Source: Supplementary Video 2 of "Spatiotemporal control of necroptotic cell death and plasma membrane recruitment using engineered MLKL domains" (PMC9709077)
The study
The authors fuse residues 1-140 of human MLKL, the protein that carries out necroptosis, to CRY2olig, a plant photoreceptor variant that self-associates in blue light. They add an N-terminal FLAG tag, meant to lower the activity of the construct in the dark, and test the fusion in cultured cells.

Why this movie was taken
It is part of the basic test of the FLAG-tagged construct. HEK293T cells were transfected with FLAG-MLKL-CRY2olig-mCherry and bathed in 1 µg/ml propidium iodide (PI), a red dye that labels nuclei only when a cell is permeabilized. There is one greyscale panel; mCherry (the MLKL fusion) and PI are both red and appear to share this channel, so they are not separated by colour. Blue light starts at the beginning of the movie; the matching figure used 100 ms pulses of 488 nm every 30 s. The printed clock runs from 00:00 to 29:30, read as min:s, about 30 s per frame over 60 frames. No scale bar is seen in the two frames checked.

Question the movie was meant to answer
Do the distribution of the MLKL fusion, the shape of the cells and the PI signal change after blue light, and if so when and in which cells?

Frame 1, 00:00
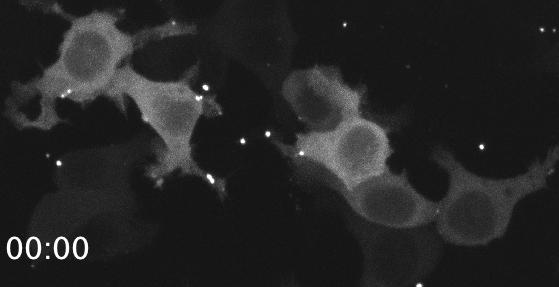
In necroptosis, the kinase RIPK3 phosphorylates MLKL's pseudokinase domain, freeing its N-terminal four-helix bundle. MLKL then oligomerizes, binds phosphoinositides at the plasma membrane and permeabilizes it. This fusion keeps only the helix bundle and the start of the brace, so neither RIPK3 nor the pseudokinase controls it. Blue light instead should make CRY2olig self-associate, testing whether forced clustering is enough to send MLKL to the membrane and kill the cell. The cells' own pathway should add little, because RIPK3 has no target domain on the fusion, although RIPK3-dependent necroptosis has been reported in toxin-treated HEK293T cells (PMC9374677).

At the start of illumination the cells look intact and the fusion largely unassembled. It fills the cytoplasm smoothly, with no continuous enrichment at the cell edge, and is weaker in the nuclei, probably because a protein of roughly 100 kDa enters slowly. No nucleus stands out brightly, so there is no sign of PI entry. The cells remain spread, with tapering processes and fine edge spikes, arguing that dark activity is low. Expression varies widely, from bright cells to barely visible neighbours, which could later set who responds and when. The intense specks, many lying outside cells, are probably debris; those overlapping cell edges cannot be excluded as pre-existing aggregates.

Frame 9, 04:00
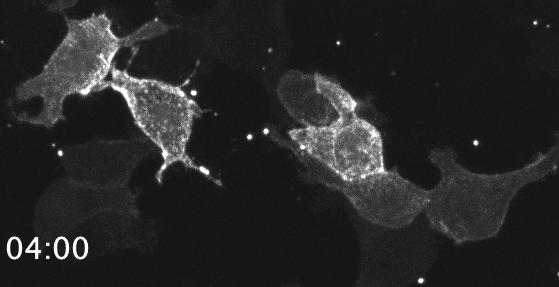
Blue light is driving the MLKL fusion out of the cytosol and onto membranes within one pulse interval. By 00:30 the brighter cells have a fusion-rich edge, and the nuclei no longer stand out as dark, probably because the surrounding cytosol is depleted. Such speed implies that existing protein relocates: CRY2olig clustering probably gives the helix bundles enough combined avidity to hold phosphoinositides. The edge becomes stronger and patchy by 01:30, especially where the two left-hand cells meet.

Puncta come next, appearing first in the brightest central cell and by about 03:30 across its strongly expressing neighbour on the left. They could be cytosolic clusters, endosomes or patches on the upper or lower membrane. Dimmer cells show only faint edges and fine specks, consistent with concentration-dependent assembly.

The left-hand cells also retract, leaving thin fibres and a narrowing bridge. No nucleus has brightened distinctly, so recruitment and early shape change precede detectable PI entry.

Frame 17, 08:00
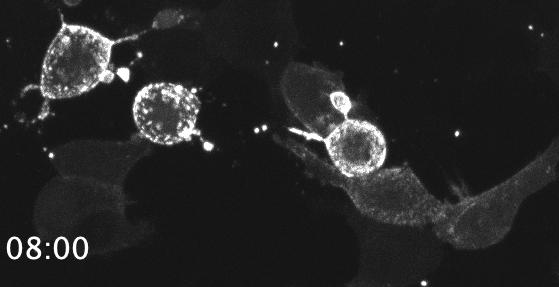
The strongly expressing cells now lose their spread shape, probably because membrane-bound MLKL clusters disturb the link between membrane, actin cortex and adhesions; calcium entry through early lesions could also drive contraction. The lower left-hand cell is nearly round by 05:30, and its bridge to the upper cell parts between 06:30 and 07:30, stranding a fusion-rich remnant. The central cell rounds by about 06:30, drawing one lobe into a spike and another into a stalked bulb. The upper left-hand cell, initially dimmer, follows by 07:30. Trailing fibres favour retraction over swelling alone.

Inside the lower left-hand cell, puncta coarsen and surround a smooth, probably nuclear centre, making endosomes or cytosolic clusters likelier, though membrane patches remain possible. Rounding itself may concentrate the edge signal.

Moderate expressers become grainier, and the right-hand one withdraws an arm; the dimmest stay spread, supporting dose dependence. No nucleus shows clear PI brightening, so rounding precedes detectable permeabilization.

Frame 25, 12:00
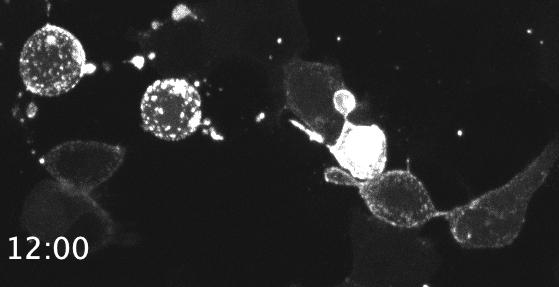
The central cell has now lost its membrane barrier. Its nucleus is still dark at 09:00, partly bright at 09:30 and saturated by 10:00, too fast and too nuclear for fusion redistribution, so this is probably PI entering and binding DNA. It comes about 3 minutes after rounding. At 09:30 a diffuse haze also spreads into the medium around the cell, then fades by about 12:00, so soluble contents are probably escaping as dye enters. The part of the nucleus stained first lies toward the retracted spike and stalk, where some of the strongest haze lies, which could mean a local opening. The glow then covers most of the cell, perhaps from PI on cytoplasmic RNA, and the outline turns angular rather than ballooning, as if osmotic tension has been released.

The lower left-hand cell rounded earlier yet still excludes PI, so rounding and visible clusters do not suffice. Its puncta coarsen and its rim becomes discontinuous; clustering into large aggregates, or membrane removal by endocytosis or shedding, might limit lesions. The upper left-hand cell breaks its tether and rounds by 10:30, also without nuclear PI.

Moderate expressers now gain beaded edges and retract, leaving a thin bridge between two of them. A dim lower-left cell also gains an edge and draws in, so low dose delays this response rather than preventing it.

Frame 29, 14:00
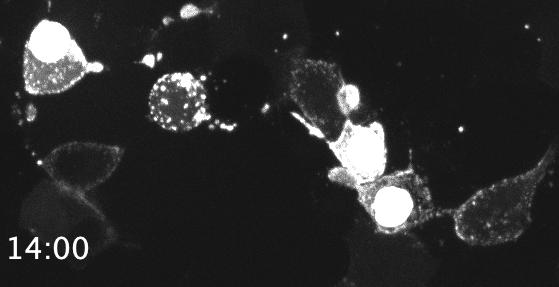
Two more cells abruptly lose their membrane barrier, each releasing a brief haze into the medium. The moderate expresser touching the central cell goes from excluding PI at 12:00 to a saturated nucleus at 12:30, with haze around it in the same frame. In the upper left-hand cell the outflow comes first: at 13:00 haze spreads from its upper edge and its outline begins to flatten while the interior is not yet flooded with PI; by 13:30 the nucleus is saturated. Contents therefore escape before visible nuclear staining, which fits sudden rupture, perhaps after lesions reach a threshold, better than a slow leak. Both cells also collapse from convex to angular, drawn between remaining attachments, supporting loss of internal pressure. Their cytoplasm becomes more diffuse, perhaps from PI on RNA.

The moderate expresser had only partly retracted and carried a fine, beaded edge, so full rounding is not required either. The brighter lower left-hand cell still excludes PI while its clusters remain coarse, so expression alone does not set the order; clustering that leaves little fusion on the plasma membrane remains a possible reason.

The right-hand cell becomes more punctate and narrows its arm but stays PI-negative, despite a thin link to the permeabilized cell, so that link probably does not pass PI freely.

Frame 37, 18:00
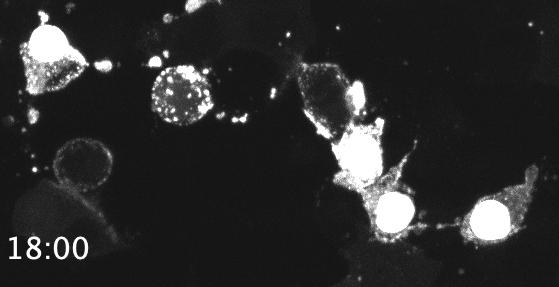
The right-hand cell now loses its barrier, showing how closely permeabilization, release of contents and shape collapse are linked. It pulls in its arm, leaving a bulb-ended stalk, and is nearly round by 16:00 with a punctate fusion-rich edge. By 16:30 it has collapsed to an angular shape and a broad haze surrounds it, while its nucleus is only partly filled with PI, with a brighter internal spot, probably a nucleolus, where PI can also bind RNA. The nucleus is saturated by 17:00 and the haze clears within about a minute. Outflow and collapse therefore precede full staining, consistent with sudden pressure loss as the membrane opens. Its timing, minutes after its linked neighbour, favours its own lesions over PI arriving through the beaded bridge, which is pinching to a barely visible thread by 17:30.

The dim lower-left cell rounds into a sphere with a beaded rim by 17:30, and the cell above the central one retracts with a sharper edge; neither takes up PI. The coarsely clustered cell still excludes PI more than 12 minutes after rounding, against under a minute here, so rounding is no clock for lysis.

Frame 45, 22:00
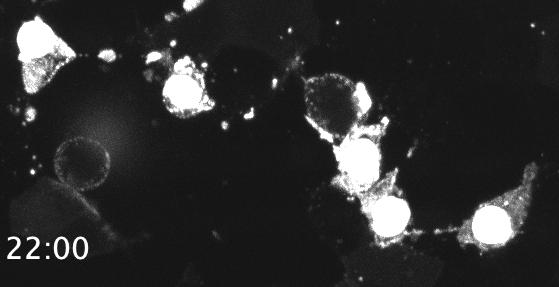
The coarsely clustered cell finally loses its barrier, about 13 minutes after rounding, so heavy clustering may have delayed lysis but did not prevent it. By 18:30 it has begun to shrink, a glow spreads between its puncta and a wide haze extends from its outer side; by 19:30 its nucleus is saturated with PI and the body markedly smaller. Loss of volume thus starts with the first dye entry and outflow, again fitting sudden pressure release. The haze fades over two minutes, but faint, bleb-like material persists beside the cell, perhaps membrane or cytoplasm expelled during collapse. Its puncta survive, suggesting that the fusion is held in membrane or large aggregates rather than simply leaking away.

The dim lower-left sphere opens next. At 22:00 a plume appears just outside it, on the side with the brightest rim patch, while the nucleus is still dark and the outline round. The plume is several times brighter than the cell's cytosol, so it is unlikely to be diluted fusion; it is probably PI binding RNA as it escapes.

The cell above the central one rounds further by 22:00, keeping a beaded rim, and still excludes PI. The permeabilized moderate expresser's trailing spike thins and breaks, leaving a fragment.

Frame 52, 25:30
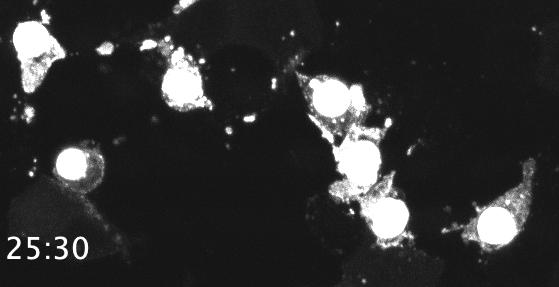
The last two rounded holdouts fill with PI within the same half-minute, so every clearly rounded or retracting cell followed here is now PI-positive. In the cell above the central one, PI at 22:30 saturates only the half of the nucleus facing the central cell's old bulb, then fills it by 23:00. Haze spreads into the medium on that same side, so local entry is likely, with DNA capturing dye as it advances. The bright bulb itself belongs to the already leaky central cell. The cytoplasm collapses to an angular shape, as before.

The dim sphere's nucleus is almost filled by 22:30, half a minute after its plume, so contents left before dye stained the DNA. Faint shreds cling to the rim where the plume emerged, probably expelled membrane or cytoplasm marking the breach. The cell stays round and shrinks only modestly, probably because few attachments pull on it. Low expression therefore does not prevent lysis.

The bridge between the two permeabilized cells, long drawn to a barely visible thread, gives way by 23:30, when its stub recoils. Very faint spread neighbours still exclude PI, arguing against general light or dye toxicity; the one beneath the sphere began no dimmer than the sphere itself, so starting signal alone does not decide who lyses.

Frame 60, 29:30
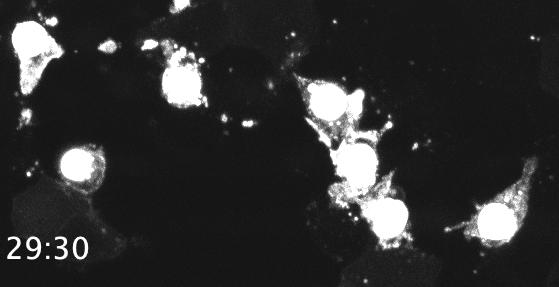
The lytic phase is over in the responding cells: no further cell takes up PI and no new haze enters the medium. What continues is slow change in leaky corpses: the dim sphere's saturated area spreads slightly and its cytoplasm draws in, with a ragged upper rim where contents had escaped. PI is probably still binding nucleic acid, though saturation can exaggerate the spread. A faint bulge beside the lowest cell of the central cluster, present before this interval, persists and may be a passive membrane bleb.

Collapsed cells keep their angular outlines, spikes and coarse fusion-rich material, suggesting that much of the fusion stays in membrane or aggregates after barrier loss.

The very faint neighbours stay PI-negative and broadly spread. The one beneath the sphere has a marked border where the two cells met, but its interior signal is even and has not fallen since the start, when it was at least as strong as in the cell that became the sphere. It is therefore not simply dimmer; perhaps its signal includes little clustering-competent fusion. The sequence supports clustering-driven killing: recruitment within a minute, retraction, then abrupt lysis at 9-23 minutes. Without dark or CRY2olig-only controls here, MLKL dependence remains an inference.

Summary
The fusion joins MLKL's killer helix bundle to a light-clustered receptor, bypassing RIPK3 and the pseudokinase domain. Before the response, at 00:00, it fills the cytosol of spread, PI-negative cells. By 00:30 it leaves the cytosol and lines the edges of the brighter cells, too fast for new synthesis; clustering probably lets many helix bundles grip membrane lipids together. Puncta spread through strong expressers by about 03:30, and these cells retract and round between 05:30 and 10:30. Each responder then loses its barrier abruptly, sending a brief haze into the medium as, or just before, PI stains its nucleus: the central cell at 09:30, its moderate neighbour at 12:30, the upper left-hand cell at 13:00-13:30, the right-hand cell from 16:30, the coarsely clustered cell from 18:30, the dim sphere at 22:00-22:30 and the cell above the central one at 22:30. Most collapse to angular shapes as this happens. By 29:30 all seven responders are leaky, with fusion-rich material probably still held in them, while very faint neighbours remain spread and PI-negative.

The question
Yes: all three change after blue light, in order. The fusion moves to cell edges by 00:30, as seen against 00:00; shape changes follow, with strong expressers retracted or rounded by 08:00; nuclear PI appears from about 09:30 to 22:30 (14:00, 22:00 and 29:30 show its progress). Seven cells respond; very faint ones do not permeabilize, although one starts no dimmer than the dim sphere, so signal level alone does not decide. Sequence and timing are clear because nuclear PI is sudden and saturating. The movie answers only partly where the fusion goes after lysis, since PI shares its channel. Light and MLKL dependence are not tested here, but in the study's focal-illumination movie one cell clusters the fusion and collapses while expressing neighbours stay smooth. Elsewhere MLKL(1-140) without a light module did not kill in 24 h, and light-clustered MLKL(1-140) did (PMC11967802).

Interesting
1. The coarsely clustered cell rounds early yet excludes PI for about 13 minutes, while a moderate expresser lyses after only partial rounding. Large aggregates, endocytosis or shedding might keep fusion out of lethal lesions. This is tentative, from one cell; imaging with a plasma-membrane marker, with ESCRT-III or endocytosis inhibited, would test it.

2. Lysis looks like venting. Haze appears at every barrier loss, and in the upper left-hand cell (13:00) and the dim sphere (22:00) it comes one frame before nuclear PI. The sphere's plume is several times brighter than its cytosol, so it is probably PI on escaping RNA. I am confident of the link with collapse, less so that pressure drives it; calcium-driven contraction is an alternative. An RNA dye in another colour, osmoprotectants of graded size and myosin inhibition would separate these.

3. In the central cell (09:30) and the cell above it (22:30), PI first fills one part of the nucleus, on a side where haze leaves the cell. This could mark a local opening, but uneven chromatin or focus could mimic it, so confidence is moderate. Fast three-dimensional imaging with a spectrally separate dye and localized blue light could test whether entry follows the clusters.

